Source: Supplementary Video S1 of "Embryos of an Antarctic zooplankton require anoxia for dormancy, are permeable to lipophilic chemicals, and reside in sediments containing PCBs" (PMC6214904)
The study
The authors isolate encysted embryos of the freshwater calanoid copepod Boeckella poppei from bottom sediment of a lake on King George Island, Antarctica. They describe how the embryos develop after dormancy, and test how salinity, light, lack of oxygen and the respiratory inhibitor rotenone affect them.

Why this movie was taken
It is part of the basic description of live, post-dormancy individuals; no chemical or low-oxygen treatment is mentioned for it. It is a single light-microscopy view of one individual, probably through the dissecting microscope used in the study (observations at 100X). No stain or fluorescent marker is described; red or orange is the natural colour of live embryos of this species, and the embryo is enclosed in a cyst wall. Cultures in the study were kept at about 2-4 °C in very dilute artificial seawater, but the conditions of this recording are not stated. No clock or scale bar is visible in the frames supplied; frame interval and playback speed are unknown, and many frames are repeats.

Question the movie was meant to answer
How do the individual and the layers around it change in shape, size and movement during the recording?

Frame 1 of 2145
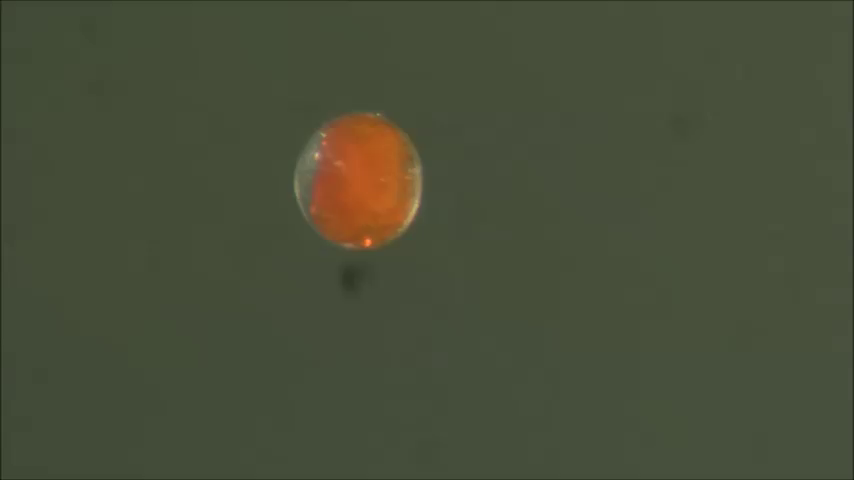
The individual is an encysted *Boeckella poppei* embryo, still enclosed and not yet a free larva: a compact body fills most of a smooth, transparent, nearly round envelope. Its natural red-orange colour probably comes from carotenoids held with the maternal lipid and yolk that fuel development without feeding. In copepod resting eggs generally, a layered wall protects the dormant embryo. After dormancy ends, metabolism resumes, the embryo builds a nauplius, and the outer wall splits. An inner membrane then typically swells as water enters osmotically, and the nauplius finally escapes from it by swimming movements.

Here the embryo has drawn away from, or been separated from, its envelope on one flank, where a clear crescent of fluid lies beside a rather straight body edge; elsewhere it lies close against the wall. That space could be early fluid uptake beneath the envelope or simply the embryo's shape within it. I see no rupture and cannot resolve limbs or a definite eye, so the exact stage is open, as is whether this envelope is the outer wall or an inner layer.

The recording, with no treatment mentioned, tests whether the layers split or expand, whether the body changes shape, and when movement begins.

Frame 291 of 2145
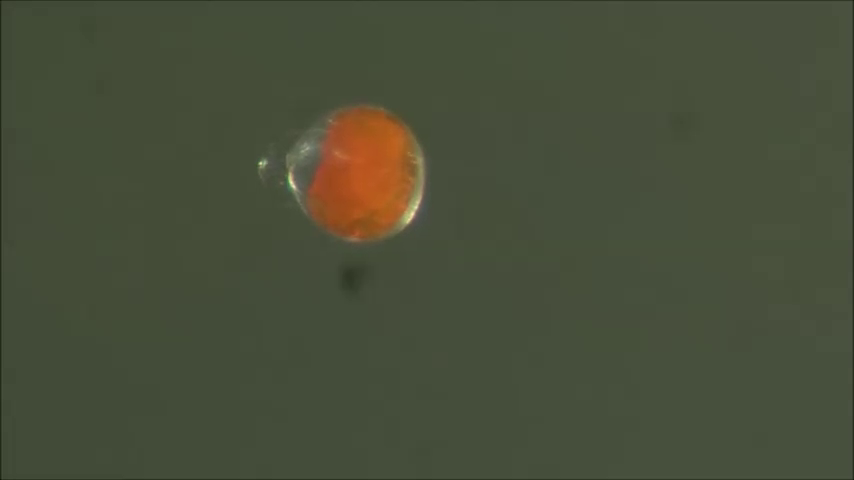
The embryo's coverings have begun to give way at one place, the flank where fluid already separated it from its envelope. The smooth wall there first draws out into a blunt point. A thin, transparent layer then appears beyond the bright rim and moves steadily outward, its small refractile tip still joined to the rest by faint strands. At least two layers are therefore present, though I cannot tell whether the outer one is an expanding membrane or a lifted flap of split cyst wall.

Gradual, one-sided advance fits pressure from water entering beneath the coverings, pushing through a weakened spot. That is probable rather than shown, since neither water flow nor a clear tear edge is visible. The embryo keeps nearly the same size and its straight edge tilts only slightly, so body growth is an unlikely driver. I see no limb beats, although small muscular pushes could be missed. The embryo remains enclosed; this looks like the start of emergence, not escape.

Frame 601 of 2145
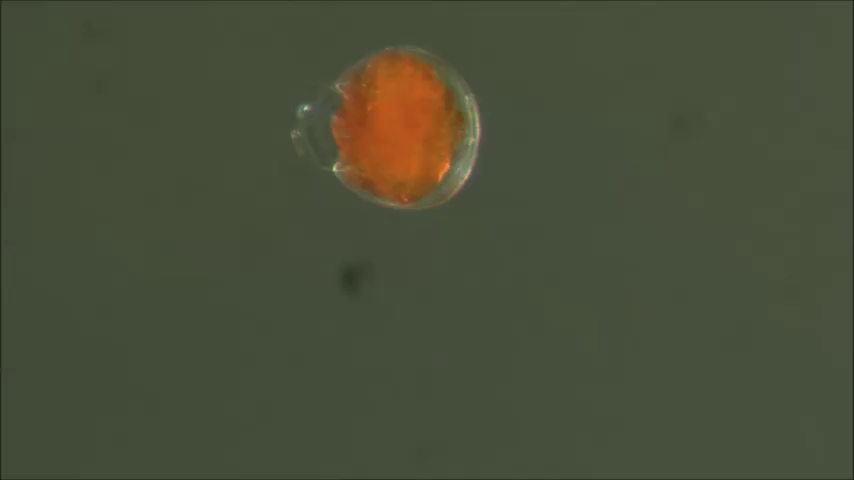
The embryo's inner membrane is now ballooning out through a widening hole in the stiffer outer wall. The small transparent blister fills into a rounded bulge by about the middle of the interval. The two bright points at its neck, probably the edges of the torn wall, then move steadily apart, so the bulge becomes broad-based. This favours an expanding membrane over a lifted flap, although the join between layers is not fully resolved.

Fluid space also grows on the flank opposite the opening, and the whole enclosure enlarges. Both fit water entering osmotically and pressing outward in all directions, with the wall yielding where it is already split.

The embryo itself enlarges too: its outline gains about 28% in area, becoming roughly 8% longer and 17% broader, and its straight edge now bulges toward the opening. Because length and breadth grow together, turning or a simple relaxation of shape explains this less easily than water uptake by the embryo as it is released from compression, though its thickness cannot be seen. Its margin turns lobed, but I cannot identify limbs. No limb beats are visible, and its drift across the field need not be swimming.

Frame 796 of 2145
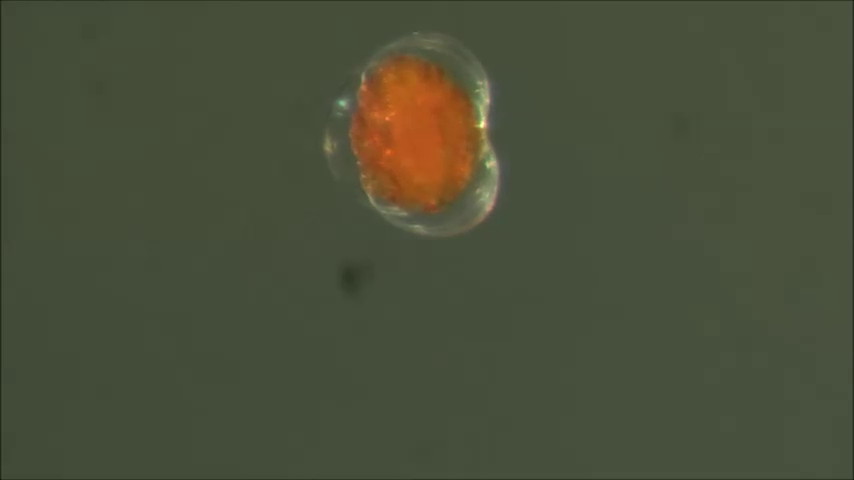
The split outer wall is now gaping like a two-part shell, probably bending on the side opposite the tear. The bright torn edges keep separating, fastest in the middle of the interval. Over the same period the opposite wall first flattens, then folds inward into a notch that touches the embryo. The far-side fluid crescent disappears at the notch, while clear spaces widen at both ends of the embryo, as if the two halves were swinging away from it.

My earlier picture of pressure simply pushing outward in all directions is therefore incomplete, because uniform inflation would not dent the wall. More likely the swelling inner membrane wedges the tear open and the stiff wall buckles at a hinge, perhaps helped by its own elastic recoil. Local membrane collapse is a less likely alternative.

The membrane over the opening broadens without protruding farther. The embryo changes little in size, stays enclosed and shows no limb beats, so the coverings appear to be doing most of the moving.

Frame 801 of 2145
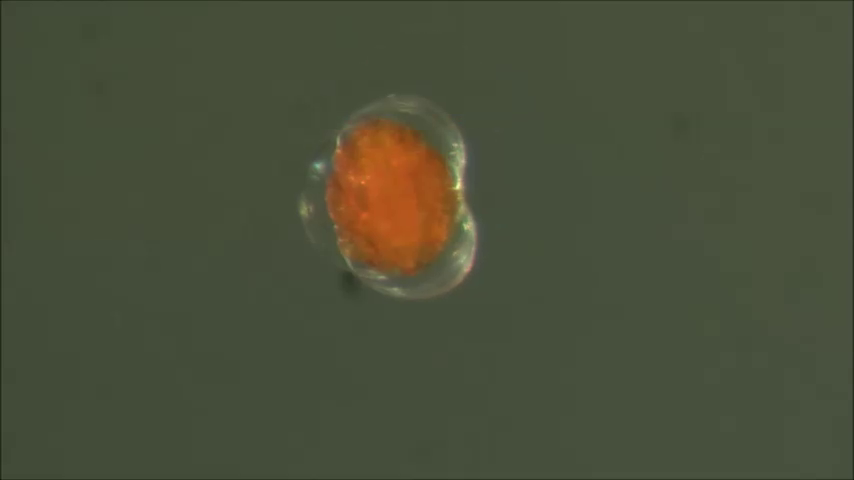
The embryo and its coverings are essentially unchanged over these few frames. The gaping outer wall, its inward fold against the embryo and the thin membrane bulging through the tear all keep the same shape and spacing. The fluid spaces at the two ends of the embryo also stay the same.

The whole individual shifts as one rigid unit, without turning and without any deformation of the body or membrane. A limb-driven push would probably rock the embryo inside its envelope or dent the membrane, so this looks like passive displacement, either by water movement or by the dish being repositioned, rather than the first swimming effort.

The fold and gape persist through the shift, so they are not a momentary distortion. This fits a wall that has buckled and is being held open, probably by the swollen inner membrane, but it does not distinguish that from the wall's own recoil. The embryo is still enclosed, with no visible limb beats.

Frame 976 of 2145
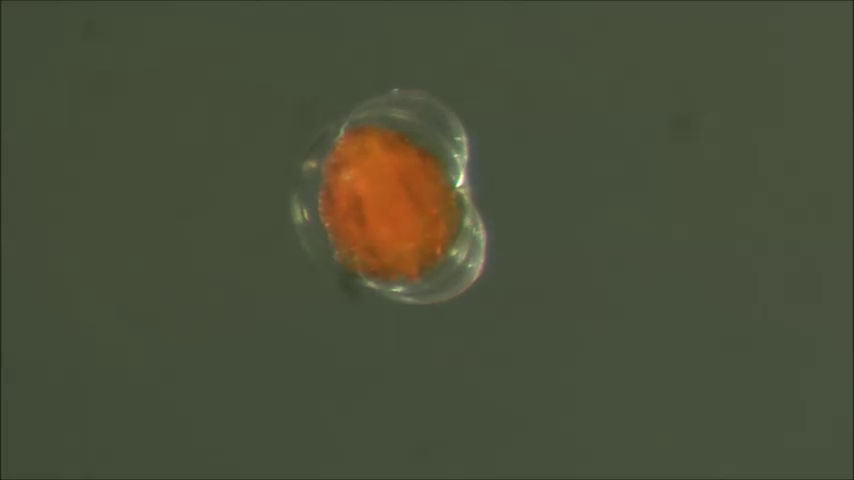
The outer wall keeps folding open around its hinge, and the embryo, still in its inner membrane, is being shifted slowly toward the tear. The inward fold sharpens into a narrow cleft while the two halves of the shell bulge farther apart. Clear space widens between the embryo and the shell at both ends, most obviously in the larger half. The membrane moves outward through the opening together with the embryo's leading flank, gradually and without jerks. This fits continued swelling of the inner membrane, probably osmotic, with the buckled wall now also pressing from behind; wall recoil alone remains possible.

Curved lines appear inside both halves. They may be the inner membrane peeling away from the shell, or the shell's own rims coming into view.

The embryo broadens only slightly, and darker lengthwise bands and an uneven lower margin become clearer. These could be developing limbs or body folds, but slight rotation or refocusing could also reveal them. I see no limb beats.

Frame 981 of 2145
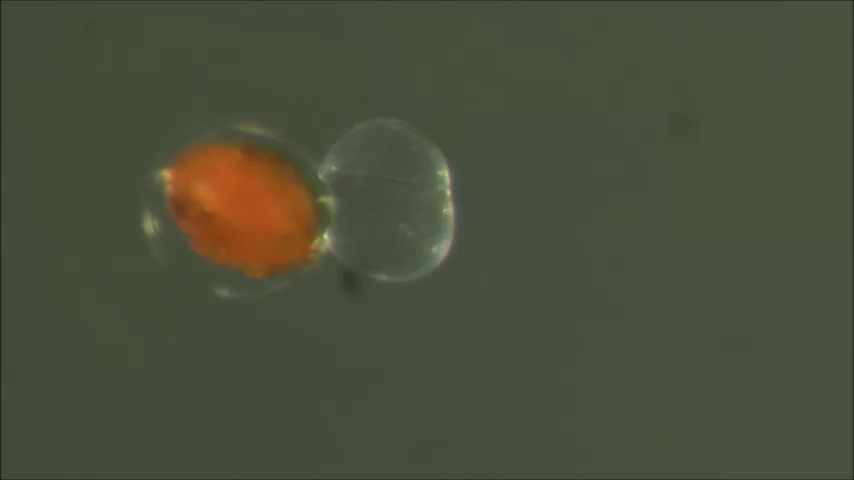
The embryo has abruptly left its outer wall, still sealed inside the inner membrane, so this is expulsion from the shell rather than hatching as a free nauplius. After the long, slow gaping, the membrane-bound embryo slips out within a few frames and the emptied shell lies beside it, touching or still attached where bright points mark the probable torn rim. A cut in the recording could exaggerate the suddenness.

The empty shell loses its deep cleft and springs back to a rounded outline, with a faint line that may be a crease or tear edge. The wall is therefore elastic and was being held bent by its contents. This weakens my earlier idea that its own recoil opened it: recoil tends to close it, and probably squeezed the embryo out once its widest part had passed the opening.

The embryo now looks more oval, with fluid around most of it; release from the wall or rotation could explain this. I see no limb beats, though a muscular push cannot be excluded.

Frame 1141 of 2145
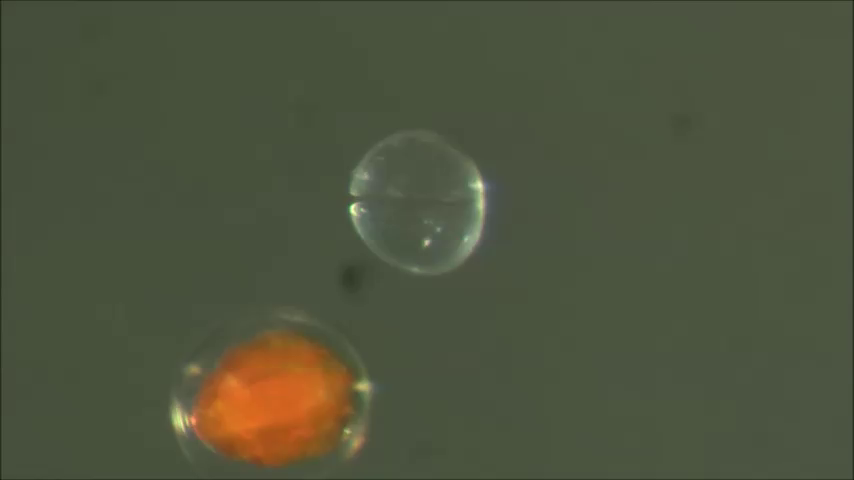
The embryo separates completely from its outer wall while remaining sealed in the inner membrane. A gap appears early and then widens steadily with no visible tether, so any earlier attachment was brief.

The emptied shell mostly recoils early, its two halves closing until only a small notch remains at the mouth. The line across it is now better read as the tear than as a crease, with the flattened side opposite probably being the hinge. This supports an elastic wall that had been forced open.

The inner capsule is about 1.4 times as wide as the closed shell, consistent with earlier osmotic swelling, but it enlarges little, if at all, during this interval. The capsule looks nearly round, with fluid around the embryo.

The embryo turns gradually as the capsule moves away. Smooth travel without visible limb beats or membrane dents suggests passive rolling or drift. Uneven margins and lengthwise bands could be folded limbs, but remain unresolved.

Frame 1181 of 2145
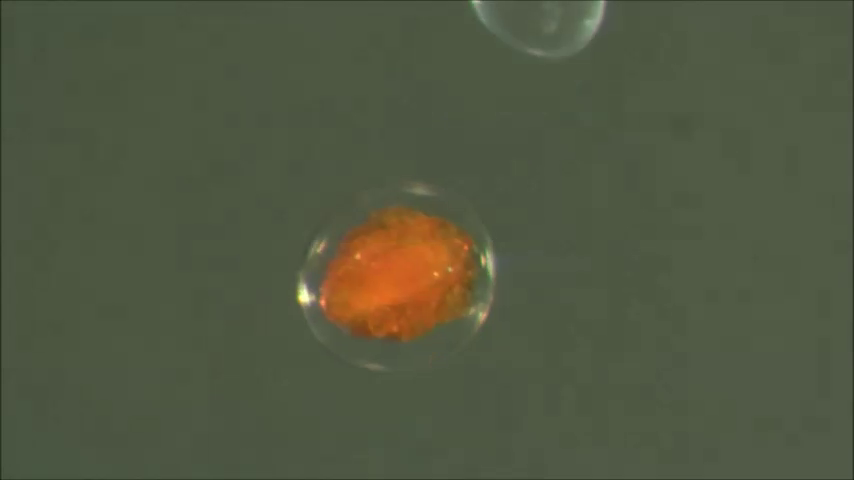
The embryo stays sealed in its inner membrane and drifts farther from the discarded wall, with no sign yet of a second hatching step. The whole field is repositioned at the start and end. In between, the gap hardly changes at first and then widens quickly while the shell stays put, so the capsule itself is moving, in a step rather than a steady glide. The embryo keeps almost the same orientation as it travels, which argues against the passive rolling I proposed for the last interval. A pulse of water movement, or slipping down a sloping dish after briefly sticking, is more likely, and I see no limb beats or membrane dents.

The capsule keeps its diameter and round shape, so the fast swelling is probably over, with water entry balanced by membrane tension.

Sharper focus, rather than development, now reveals a smooth central band flanked by darker, granular, lobed margins. The band could be remaining yolk, with differentiating tissue or limb buds around it. No distinct jointed limbs or eye are visible, which weakens my folded-limb reading and leaves open that this embryo has left its wall before it is a finished nauplius.

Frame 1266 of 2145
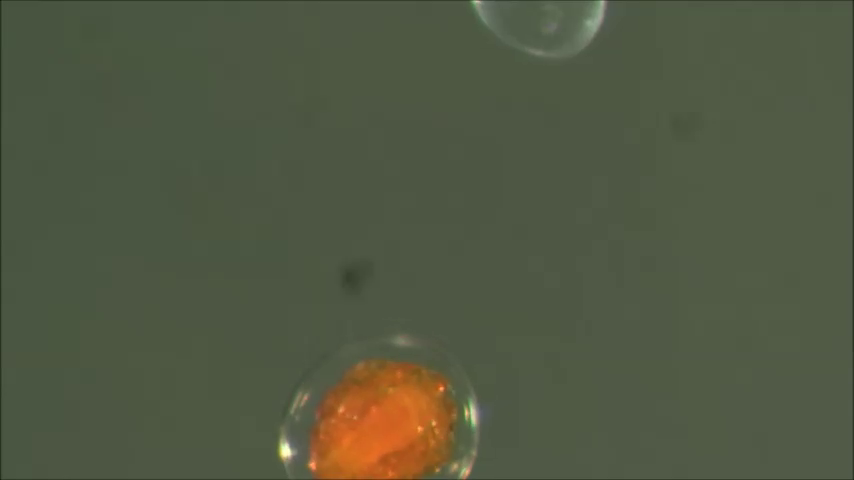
The embryo, still sealed in its inner membrane, keeps moving away from the discarded wall and now turns slightly as it travels. The empty shell stays put, so the capsule itself is moving. It goes unevenly: slowly at first, then in a faster step, then slowing before moving on again, although uneven playback could contribute.

The embryo's central band gradually tilts more steeply, and its surface spots shift relative to the capsule. This partly revives the slow rolling I rejected for the last interval, though the embryo could also be turning inside its fluid space. Local water movement or a sloping dish could drive the capsule while the shell stays stuck to the bottom. Weak muscular activity is possible, but no limb beats or membrane dents support it.

The membrane keeps its diameter and rounded outline, again consistent with swelling having levelled off. The embryo's more compact outline probably reflects the turn, since no new limbs or eye appear. Part of the capsule is now out of view.

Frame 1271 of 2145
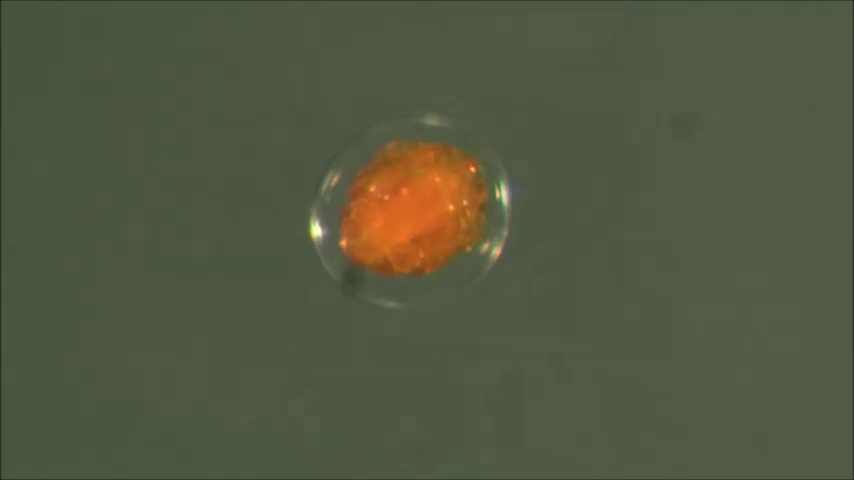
The embryo remains sealed and quiescent in its inner membrane, with no new hatching step over these few frames. At first the capsule makes another short move away from the stationary shell. The much larger shift that follows is probably the observer re-centring the dish, since fixed dark spots in the optics stay put while the embryo passes beneath one of them. It therefore says nothing about swimming.

The embryo keeps its orientation, with the same refractile droplets, perhaps lipid, in the same places relative to the membrane. The turning described in the last note has not visibly continued here.

The part of the capsule that had been out of view is now visible, and its membrane appears continuous, with no tear or bulge. Its diameter is unchanged, so swelling still appears to have levelled off. The embryo is a compact oval with a rounded, lobed margin and fluid all around it. No free limbs, eye or limb beats are evident, so it may still be completing nauplius development, although folded limbs could be hidden.

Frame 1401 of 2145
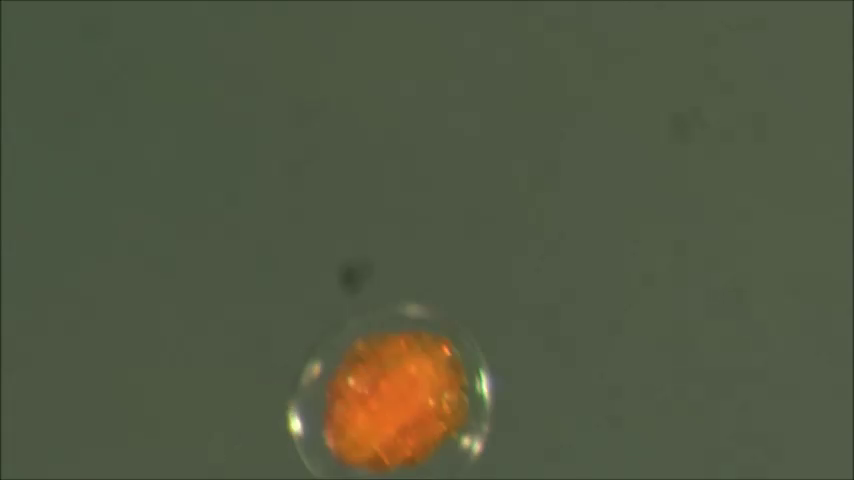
The embryo remains sealed and outwardly quiet in its inner membrane, with no second hatching step. The capsule travels a long way in uneven steps, then partly reverses in the last stretch as detail blurs. With the discarded shell out of view, drift cannot be separated from repositioning of the dish. Without visible limb beats or membrane dents, this is not evidence of swimming.

The embryo turns slightly and gradually: its central band stands a little steeper and a marginal droplet shifts around the rim. Slow rolling or turning within the fluid could explain this. The bright patches on the membrane barely turn, but are probably lamp reflections, so my earlier use of the membrane as a reference for turning was unreliable.

The visible membrane stays smooth and nearly unchanged in diameter, supporting an osmotic plateau. The embryo's rounder outline probably reflects its turn; no limbs or eye have become distinct, leaving its stage unresolved.

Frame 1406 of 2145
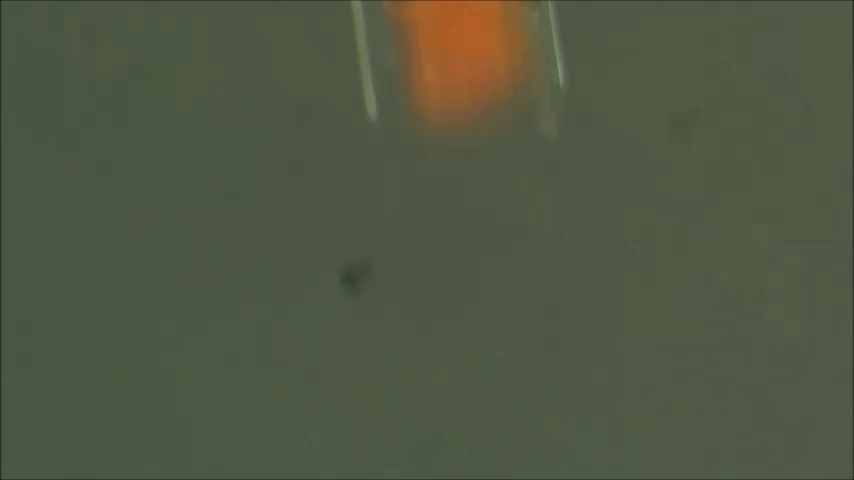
The embryo shows no new hatching step here. It and its inner membrane are carried rapidly across the field as one unit, almost certainly because the observer moved the dish. The fixed dark spot in the optics stays put while the capsule leaves its place beside it within a few frames. The membrane's highlights and the embryo are then drawn out in the same direction by motion blur, so the apparent column shape is not elongation of the body or membrane.

The highlights on the two sides form nearly parallel streaks about as far apart as before, as expected if the membrane is still inflated and moving rigidly. A swimming nauplius would probably move in jerks and dent or rock within its covering, but blur this strong could hide small limb beats. With part of the capsule out of view, an intact membrane cannot be confirmed, and the embryo's stage remains unresolved.

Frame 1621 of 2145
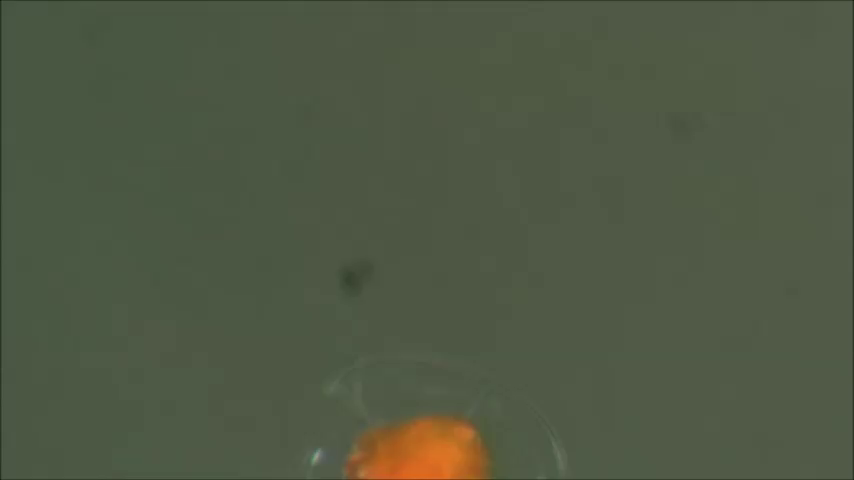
The embryo's inner coverings suddenly give way at one place and begin to expand again, so my view that swelling had levelled off was true only temporarily. At first the capsule is a crisp, round sphere of nearly unchanged size. Then, near mid-interval and within only a few frames, it jolts and its wall becomes doubled on one flank, with a small crumpled bright patch there. The outline enlarges from that moment, fastest at first and then more slowly, to about 1.3 times its former width, roughly double the volume if still spherical. The embryo does not grow comparably, so the gain is mostly fluid space.

Probably one restraining layer has split at that flank, letting a thinner, more compliant membrane inside it take up water osmotically. The abrupt start, the decelerating swelling and the fold or flap that persists near the same flank all support this, although the defocused layers cannot be fully traced, and stretching of a single membrane remains possible.

The embryo keeps its central band and nearly the same orientation, while its margin grows more uneven and a small dark, lobed knob begins to stand out at one end. I see no limb beats, so fluid pressure rather than swimming probably drives this step. It remains surrounded by membrane, not visibly free.

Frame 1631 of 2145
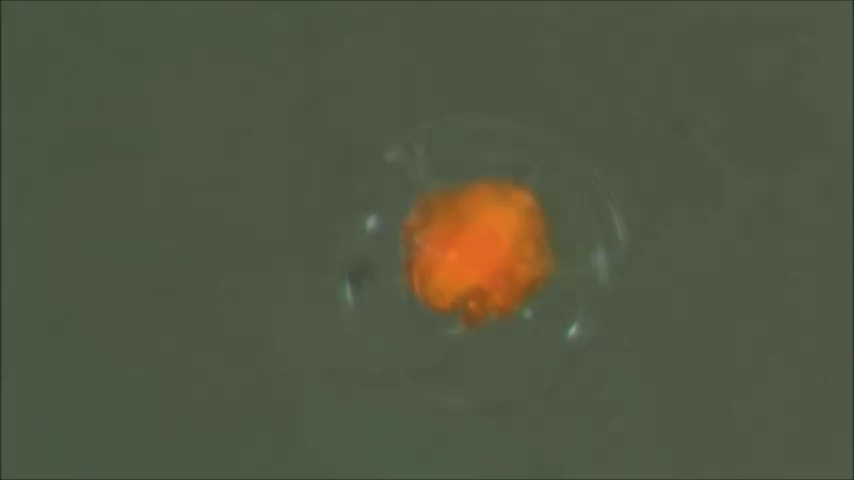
The embryo is still enclosed and outwardly quiet, with no new hatching step over these few frames. It drifts slightly, then shifts abruptly while the dark spot in the optics stays fixed, so the observer almost certainly re-centred the dish. The embryo and the fold in its coverings keep their arrangement, which argues against a swimming burst.

The whole capsule is now in view, and its faint outer border can be followed most of the way round, about twice the embryo's width. This supports the recent expansion as real fluid gain rather than a local flap, probably from osmotic water entry. Highlights lying inside that border hint at a second, nested layer, but they could be reflections or folds, and a small tear could be missed where the border fades.

The embryo shows a bright central mass, possibly remaining yolk, and a darker, lobed knob at one end. That end had slipped out of view just before, but the knob was already standing out earlier, so it is not a new outgrowth; it is probably a limb tip or body end beginning to lift from the surface. I see no distinct limbs or limb beats.

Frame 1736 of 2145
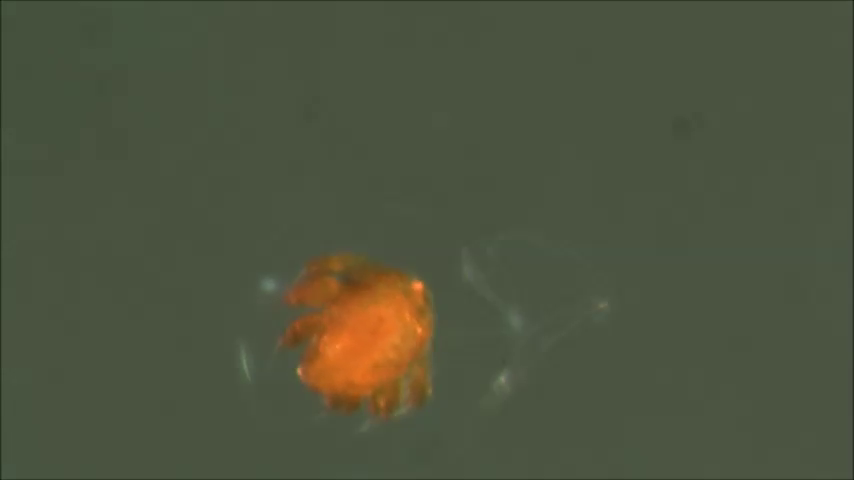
The embryo is now recognisable as a nauplius, with limbs that open away from its body as it slips out of another covering. Early on the limbs lie packed against the body, but two or three tips bearing fine pale bristles, probably setae, already project at one end. One covering then gathers into a crumpled sheet, and as the nauplius moves clear of it, tapering limbs separate along one flank. The body next turns smoothly until mainly its rounded back is seen, a plain oval, and turns on so that limbs reappear fanned out from both sides.

The turn is gradual and coincides with sliding out of the sheet, so passive rolling could explain it as well as muscle. Turning alone is a poorer account of the limbs: in the last view, not far from the first, they stand farther off the body. Slow extension is therefore likely, though no beat is resolved. My doubt about folded limbs now looks wrong: the dark lobes were probably limbs packed against the body. Copepod nauplii generally have three limb pairs; I cannot count all of them here.

Membrane highlights keep nearly the same spacing until mid-interval, suggesting an inner layer stayed inflated as the outer one slipped off. Some persist on the far side later, so the nauplius may still be enclosed; complete escape is not shown.

